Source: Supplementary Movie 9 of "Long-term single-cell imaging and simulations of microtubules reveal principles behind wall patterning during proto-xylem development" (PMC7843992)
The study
The authors use a dexamethasone-inducible VND7 line to make Arabidopsis hypocotyl epidermal cells turn into proto-xylem cells, whose cortical microtubules rearrange into bands separated by gaps. They combine live imaging with computer simulations to study this rearrangement.

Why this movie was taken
It is part of the work on where and how new microtubules are nucleated in induced cells. Microtubules carry mCHERRY-TUA5 (magenta, left panel); GCP3-GFP labels the γ-tubulin complex protein GCP3, part of microtubule nucleation complexes (green, middle panel); the right panel is the merge. The thick magenta structures are microtubule bands, with a gap between them. Grey lines and an arrowhead, added by the authors in some frames, mark microtubules and a GCP3 focus of interest. Spinning disc microscopy; 20 frames, printed clock 0 to 95 s, so about 5 s apart. The length of the white scale bar is not given in the available description of this movie.

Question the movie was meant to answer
How do individual microtubules and GCP3 foci behave over time at the bands and in the gap between them?

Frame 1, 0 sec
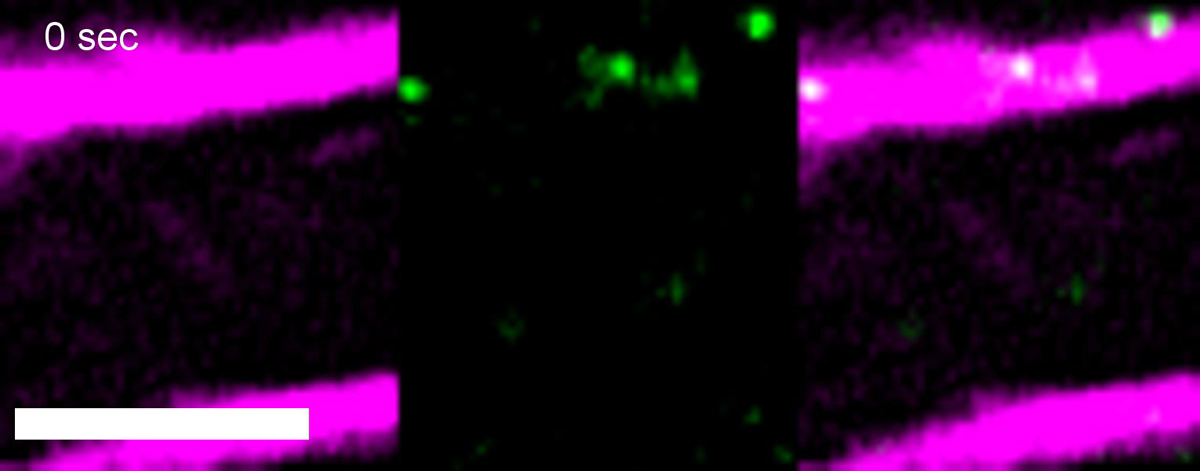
This hypocotyl epidermal cell has been pushed into proto-xylem fate by VND7 and has already sorted its cortical microtubules into dense bands separated by a nearly empty gap. In proto-xylem, such bands guide cellulose synthase, so the wall thickens beneath them and stays thin in between. Plant cells lack centrosomes; from other work, γ-tubulin complexes containing GCP3 are recruited to the cortex, mostly onto existing microtubules, and start new ones either parallel to the parent or as branches at roughly 40°. Many complexes dock and leave without nucleating. Recruitment to the lattice should therefore favour bands and starve gaps, and the movie can test this focus by focus.

At the start, GCP3 is concentrated on the upper band, in several bright foci and a diffuse cluster, while the lower band carries only weak ones. The band's tubulin signal is saturated, so single microtubules inside it cannot be resolved. The gap is not quite empty: a faint oblique streak crosses its middle and a short one lies just below the upper band, probably sparse single microtubules. Two dim GCP3 foci also sit in the gap without a clear microtubule, so they may be idle complexes, or background. One frame cannot show whether any focus is nucleating.

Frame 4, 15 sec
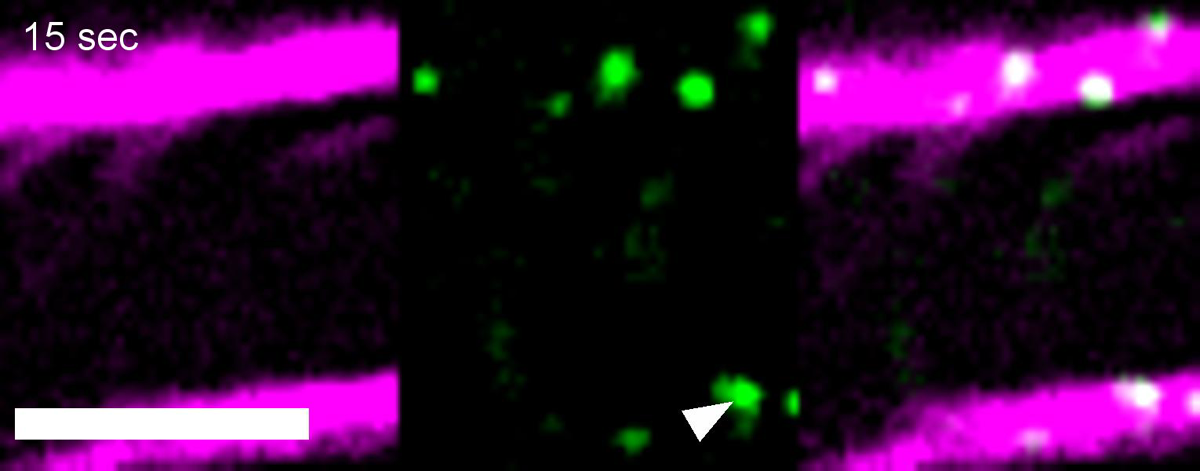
Over these 15 seconds the bands recruit and hold nucleation complexes, while the gap keeps none. The GCP3 focus marked by the authors is clear by 5 s on the gap-facing edge of the lower band, then stays in place and brightens through 15 s, as expected of a complex docked on a microtubule. On the upper band three foci persist throughout and a fourth, bright from 10 s, is still there at 15 s. Another flares at 10 s and has dimmed by 15 s, so residence times differ. GCP3 signals in the gap are weak and shift every frame, consistent with passing complexes or noise.

By 15 s a faint tubulin stub slants into the gap from the upper band. It could be a newly nucleated branch or a microtubule splaying from the band. The short-lived focus lies about two focus widths from the visible stub, so it is a doubtful source, and the saturated band hides the true origin. No microtubule is yet visible at the marked focus. The earlier mid-gap streak loses its lower half by 5 s and the rest by 10 s, as a shrinking microtubule would, though noise cannot be excluded.

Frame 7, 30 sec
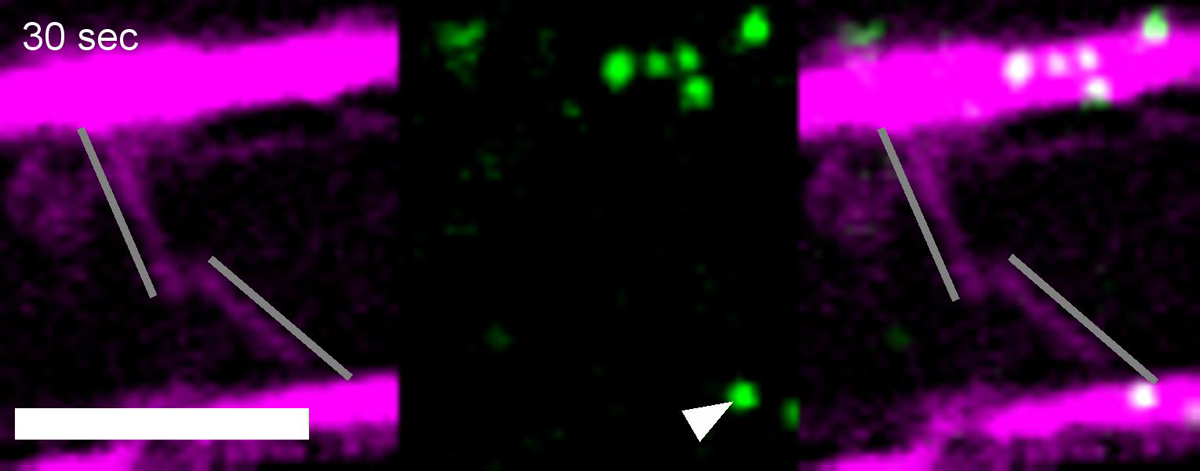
The GCP3 complex at the marked focus has now probably nucleated a branched microtubule that grows off the lower band into the gap. After at least 10 seconds with no visible product, a short microtubule appears beside the focus at 20 s. It extends at 25 s and reaches mid-gap by 30 s, lengthening most early on. It leaves the band at roughly 45°, close to the known branching angle, and GCP3 stays at its base, as expected if the complex caps the minus end while the plus end grows away.

A second microtubule lengthens steeply from the upper band between 25 and 30 s, where the earlier stub lay. A GCP3 focus lies near its base at 25 s but is gone by 30 s, so its origin is less certain. The two tips nearly meet mid-gap. Band-bound nucleation can thus feed microtubules into a gap, which then stays sparse only if they are lost.

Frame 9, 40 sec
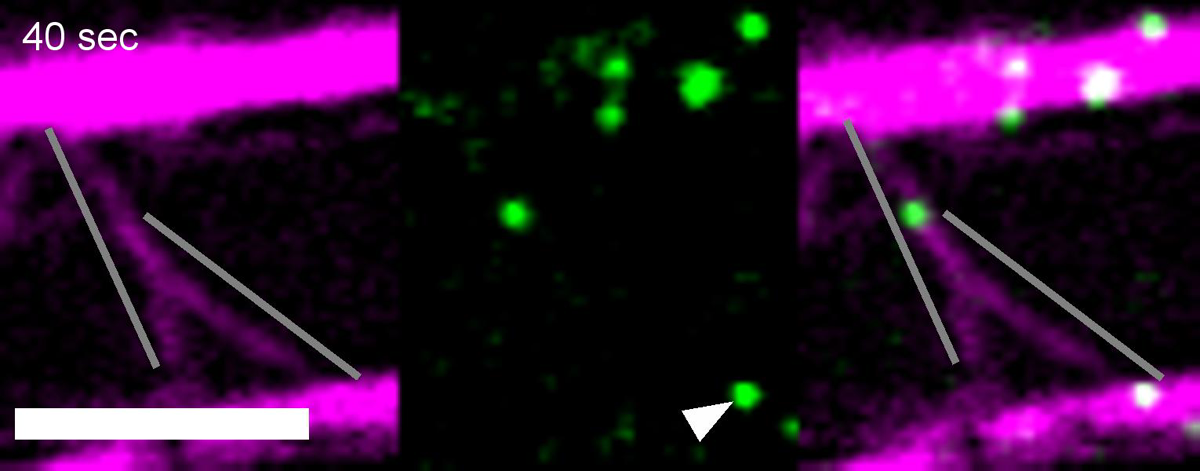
The two gap microtubules have now met. By 35 s the one from the upper band has extended nearly to the lower band, while the branch from the marked focus has reached its side. By 40 s the branch continues smoothly along its upper stretch, giving a Y shape. They converge at a shallow angle, at which plant microtubules often zipper together, so the branch probably turned and is growing along its neighbour, antiparallel if both grew out from their bands. A simple crossover is possible, but no separate end projects beyond the junction. GCP3 still sits at the branch's base, supporting a capped minus end.

At 40 s a bright GCP3 focus appears on the shared stretch, absent 5 s earlier. This is the first clear complex on a gap microtubule, consistent with lattice recruitment: once a microtubule enters the gap, it offers a docking site. No product is visible there yet.

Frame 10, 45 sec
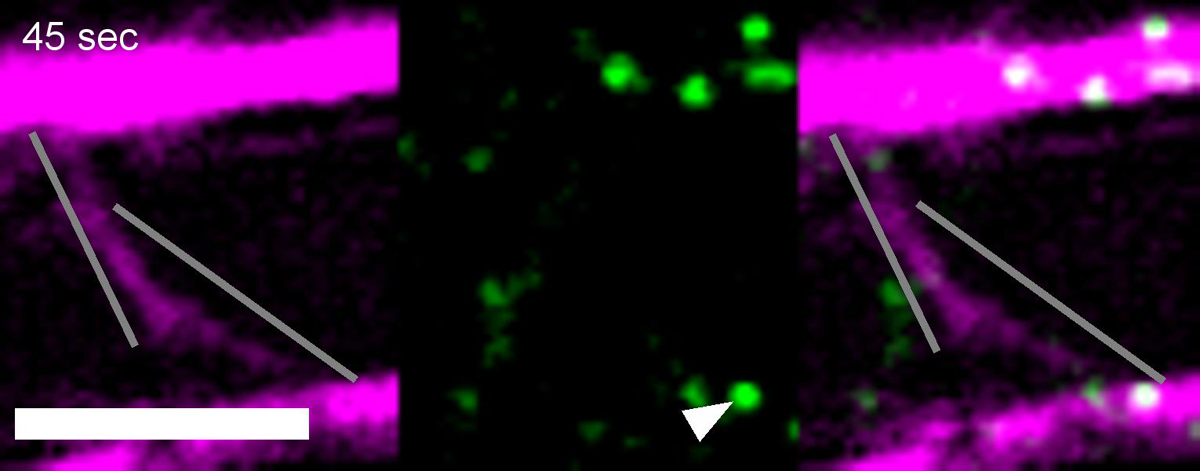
The two gap microtubules still run together, now along a longer visible stretch. Their junction has moved toward the lower band, which leaves the steep microtubule's free leg as only a short spur. The authors' line for that microtubule shortens by only about a tenth, so further zippering probably did most of this and depolymerisation from the plus end the rest. The branch still runs toward the marked GCP3 focus, though its lower part is fainter. GCP3 persists there, so the base has probably not been released.

The bright GCP3 focus on the shared stretch has left its place after a single frame, with no visible daughter microtubule. It was probably a complex that docked and left without nucleating. A dimmer focus now lies where the pair meets the upper band, more than two focus widths away, so a slide along the lattice is possible but less likely. Other weak GCP3 signals sit beside the lattice and could be passing complexes. The upper band keeps several foci in place, which still favours recruitment to the bands; a bright, elongated one there is new and may not last.

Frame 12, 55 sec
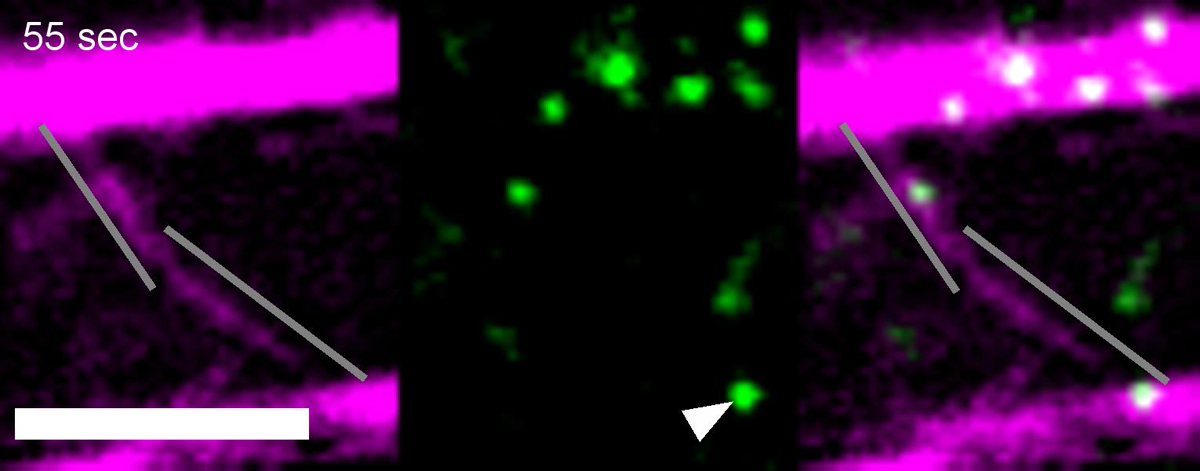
The two gap microtubules now lie along one path, but they probably overlap less. The steep microtubule's spur is gone by 50 s; from 45 to 55 s the authors' line for it shortens by about a sixth, and its overlap with the branch's line falls to about a quarter. Depolymerisation of its plus end back along the shared stretch would explain this.

The upper part also shifts sideways and its link to the upper band stays thin, so the cortex or band may hold it only loosely there. A GCP3 focus near that end, dim at 45 s, brightens and moves with the tubulin through 55 s. This suggests it is attached to the lattice, or caps the steep microtubule's minus end, which may be detaching from the band; no new daughter is visible.

The marked focus stays put at the branch's base. At 55 s a short new tubulin spur rises from the lower band toward the pair, well away from that focus and with no clear GCP3 at its foot; it may be a third microtubule growing out of the band. On the upper band a new focus persists from 50 s, while the elongated one had vanished by 50 s.

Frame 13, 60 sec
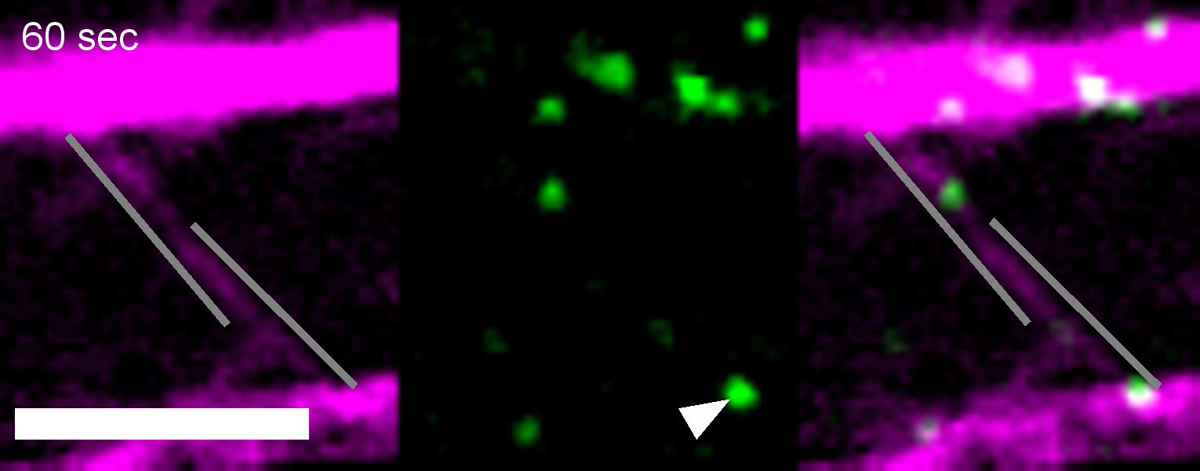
The two gap microtubules probably regain overlap, with their shared path swinging further sideways. The authors' guide lines, nearly end to end at 55 s, now run side by side mid-gap, where tubulin signal is strong. That fits an antiparallel pair zippered along part of its length, and favours two microtubules over the branch alone. The steep microtubule's line lengthens by about a quarter in 5 s, so regrowth of its plus end may have added overlap, although its tip is not resolved.

The spur from the lower band now reaches the pair, so tubulin joins the two at a second place beside the branch's GCP3-bearing base. It could be another microtubule meeting the pair.

The GCP3 focus near the upper band moves with the shifting microtubule, by about its own width, which supports attachment to the lattice. Faint tubulin extends beyond it toward the band, so it more likely sits along the microtubule than caps its end. It has no visible daughter.

The marked focus holds at the branch's base, although the tubulin just above it is very faint. A dim focus elsewhere in the gap has vanished, while another appears on the lower band.

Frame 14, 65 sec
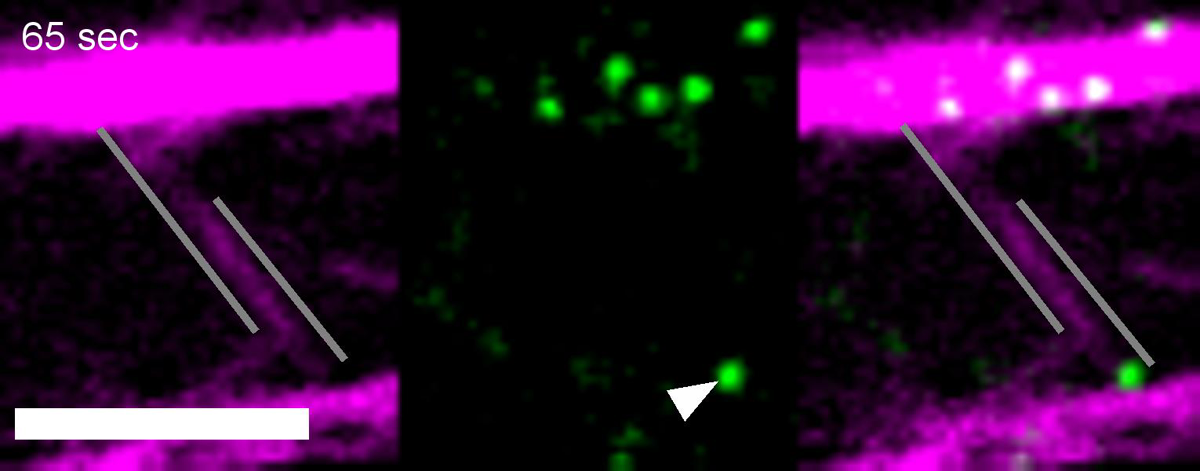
The gap pair now probably starts to pull the branch's base off the lower band, with its GCP3 complex still on the minus end. The marked focus held its place at the band's edge until 60 s; it now sits just inside the gap, displaced by nearly its own width, while several upper-band foci have not moved, so this is not drift. The shift is toward the shared stretch, along the branch's axis. In other Arabidopsis cells katanin cuts branched daughters free and the complex returns to the cytoplasm (PMC10095862); a complex that travels with its daughter points instead to an anchor that stretches or gives way. Bending of the microtubule it sits on could also move it, and one step cannot settle this.

The pair keeps swinging sideways, and the authors' lines overlap by about a third more, consistent with the branch being drawn along an antiparallel partner. The tubulin spur still joins the pair to the lower band away from the marked focus.

The GCP3 focus near the upper band has vanished without a visible daughter, so it probably unbound. A separate microtubule now enters the gap from the side, its end still short of the pair.

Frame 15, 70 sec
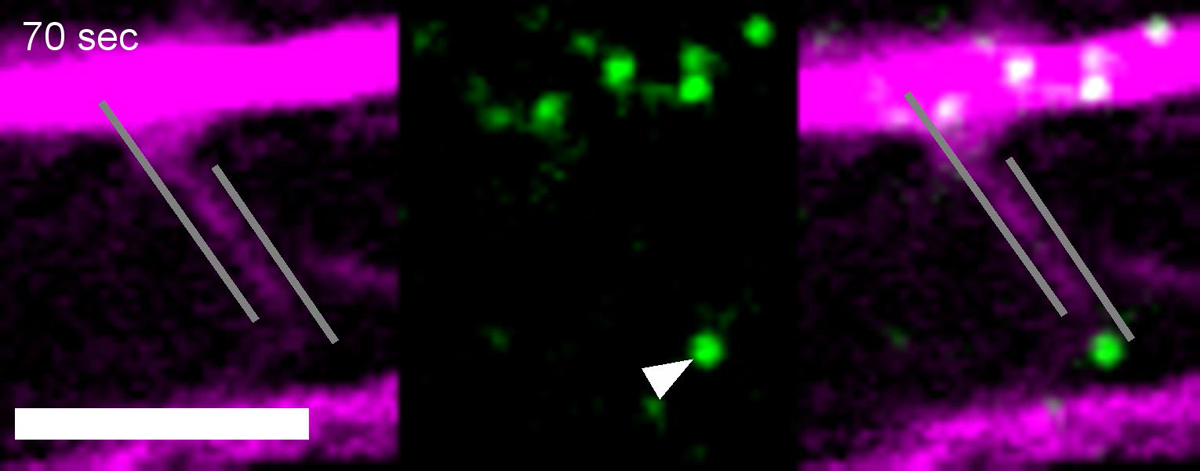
The antiparallel pair is probably pulling the branch's GCP3-bearing base across the gap. The marked focus takes a second, larger step toward the upper band and now lies about two focus widths from its old site, with clear space behind it, while several upper-band foci hold still. Two steps the same way along the pair favour a pull over random bending. Whether the anchor has broken or only stretched cannot be seen.

The authors' line for the branch shifts toward the upper band with little change in length, so the microtubule is probably translocating whole rather than shrinking from its capped end. It moves plus end first as the overlap with its partner grows further. A minus-end-directed kinesin-14 could do this, since such motors crosslink and slide antiparallel microtubules in vitro (PMC7244531); a passive crosslinker spreading in the overlap, a pull from the upper band or cytoplasmic flow are alternatives. No motor is labelled here.

The pair joins the upper band by thicker tubulin than before, so the looseness seen at 55 s was not lasting, whereas its spur to the lower band has faded. The microtubule entering from the side has grown nearly to the pair.

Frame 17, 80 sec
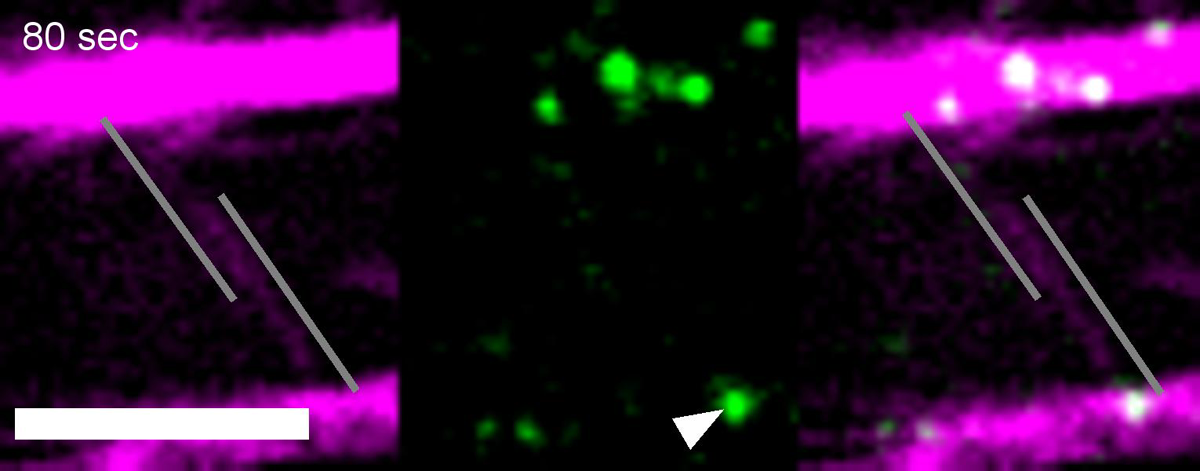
The branch's base, with GCP3 apparently still on it, has swung back to the lower band. At 75 s the marked focus is dimmer and stretched, as if moving during the exposure, and has shifted by about half its width sideways while still off the band. By 80 s it lies on the band, only about half a width from its site before the excursion, while the upper-band foci hold still. Return to nearly the same place suggests that a flexible tether stretched or pivoted and then recoiled. A new complex docking there as the old one left is possible at this frame interval.

The pull probably slackened, because the authors' lines overlap less at each step and the steep microtubule's line is about a fifth shorter by 80 s. Sliding apart or depolymerisation of its free end would both do this. Tubulin in the pair fades although the lower band's does not, so bleaching is an unlikely cause, and the link to the upper band is faint again. The spur to the lower band has gone by 75 s. The microtubule from the side reaches the pair at 75 s and has shrunk back by 80 s, so this gap loses microtubule contacts within seconds.

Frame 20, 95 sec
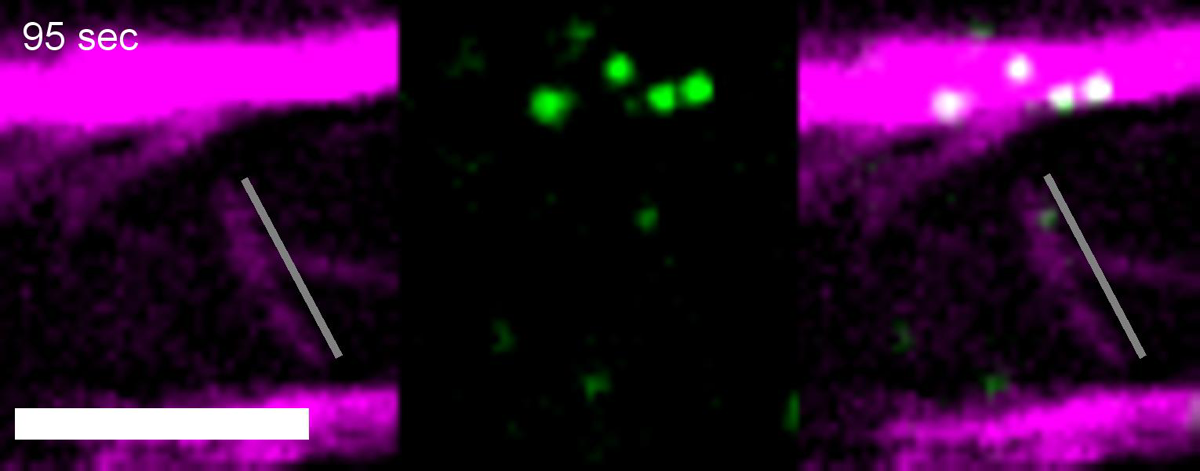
The branch has probably lost its nucleation complex and come off the lower band. The marked GCP3 focus settles back on its original site by 90 s, which supports a tether that had held through the excursion, then is gone at 95 s while four upper-band foci stay bright, so bleaching or defocus is unlikely. The authors' line for the branch has pulled back from the band, with less movement at its upper end. Release of the minus end followed by shortening fits, as does katanin severing, but neither is resolved. The loss comes about 75 s after the branch appeared; in Arabidopsis pavement cells daughters are released about 64 s after nucleation on average, with wide spread (PMC8211667).

The steep microtubule's line disappears by 90 s, so it has probably depolymerised or moved out of view. The microtubule entering from the side extends again to the branch by 90 s, and tubulin splays from the upper band. A dim GCP3 focus on the branch at 95 s may be a newly docked complex. A focus on the upper band that had been present since the start dims and is gone by 90 s, so even long-lived complexes there leave. The gap is therefore not cleared: individual microtubules turn over while the bands persist and hold most of the stable GCP3.

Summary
Nucleation complexes docked on existing microtubules start new ones, so a proto-xylem cell's dense bands can both reinforce themselves and send microtubules into the gap. Here, GCP3 stayed concentrated on the upper band, while most gap foci were weak or brief. One complex was clear on the lower band's edge by 5 s. After 10–15 s without visible product, a microtubule appeared beside it at 20 s and grew into the gap at about 45°, reaching mid-gap by 30 s with GCP3 at its base.

By 40 s it had met a microtubule from the upper band in a Y, probably zippering with it antiparallel. Their overlap shrank by 55 s, then grew to a peak at 70 s as the pair swung sideways. Over 65–70 s the GCP3-bearing base moved about two focus widths off the band, along the pair; as the overlap fell again it returned, and by 90 s it was back on its original site. GCP3 vanished from it at 95 s. The upper-band microtubule was no longer marked by 90 s. A microtubule from the side entered at 65 s, touched the pair at 75 s, retreated and re-extended. Single microtubules thus turned over or moved within seconds while both bands persisted.

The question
Partly answered. At the bands, some GCP3 foci persist: on the upper band one holds its place in all 20 frames, a second from 10 to 95 s and a third from 0 to 85 s, while others flicker. In the gap, foci on microtubules at 40 s and at 50–60 s left without visible daughters. The 15–30 s frames best support branched nucleation from a band into the gap; 40–60 s show the microtubules meeting and shifting; 65–90 s show the branch's base displaced and returning, which fits a pull by the antiparallel bundle on a GCP3 that anchors it to the band.

Nucleation inside the saturated bands, plus-end polarity, the source of the pull and the cause of the final detachment remain unresolved. With one gap and one clear nucleation event, the movie cannot give rates.

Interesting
1. The branch's GCP3-bearing base left the band and returned to the same site (65–90 s). Its anchor may be an elastic tether pulled by the antiparallel pair. The movement is certain and the return to site favours one complex, though a new one docking at 80 s is possible; the force is a guess. In the paper's Movie 7 a GCP3 in an induced cell also moves, by about its own width, as its microtubule meets one from the opposite band, whereas the nucleating GCP3 in the non-induced cell of Movie 6 barely moves. Faster imaging with a plus-end marker, in katanin and kinesin-14 mutants, could separate causes.

2. The base moved out as the pair's overlap peaked (70 s) and back as it fell (75–80 s). Pull may depend on the number of motors or crosslinkers in the overlap. Confidence is moderate to low, because polarity is inferred and overlap is read from the authors' lines. Labelled EB1 and MAP65, and *map65* mutants, would test it.

3. The upper band held several bright foci throughout, while the lower band held mainly one. Recruitment may scale with microtubule number, or bands may differ in augmin or maturity; the lower band's tubulin also weakened over the first minute. The difference is clear here, but focal plane and the limited view could contribute. GCP3 per unit tubulin, measured across many bands in z-stacks with an augmin marker, would test this.

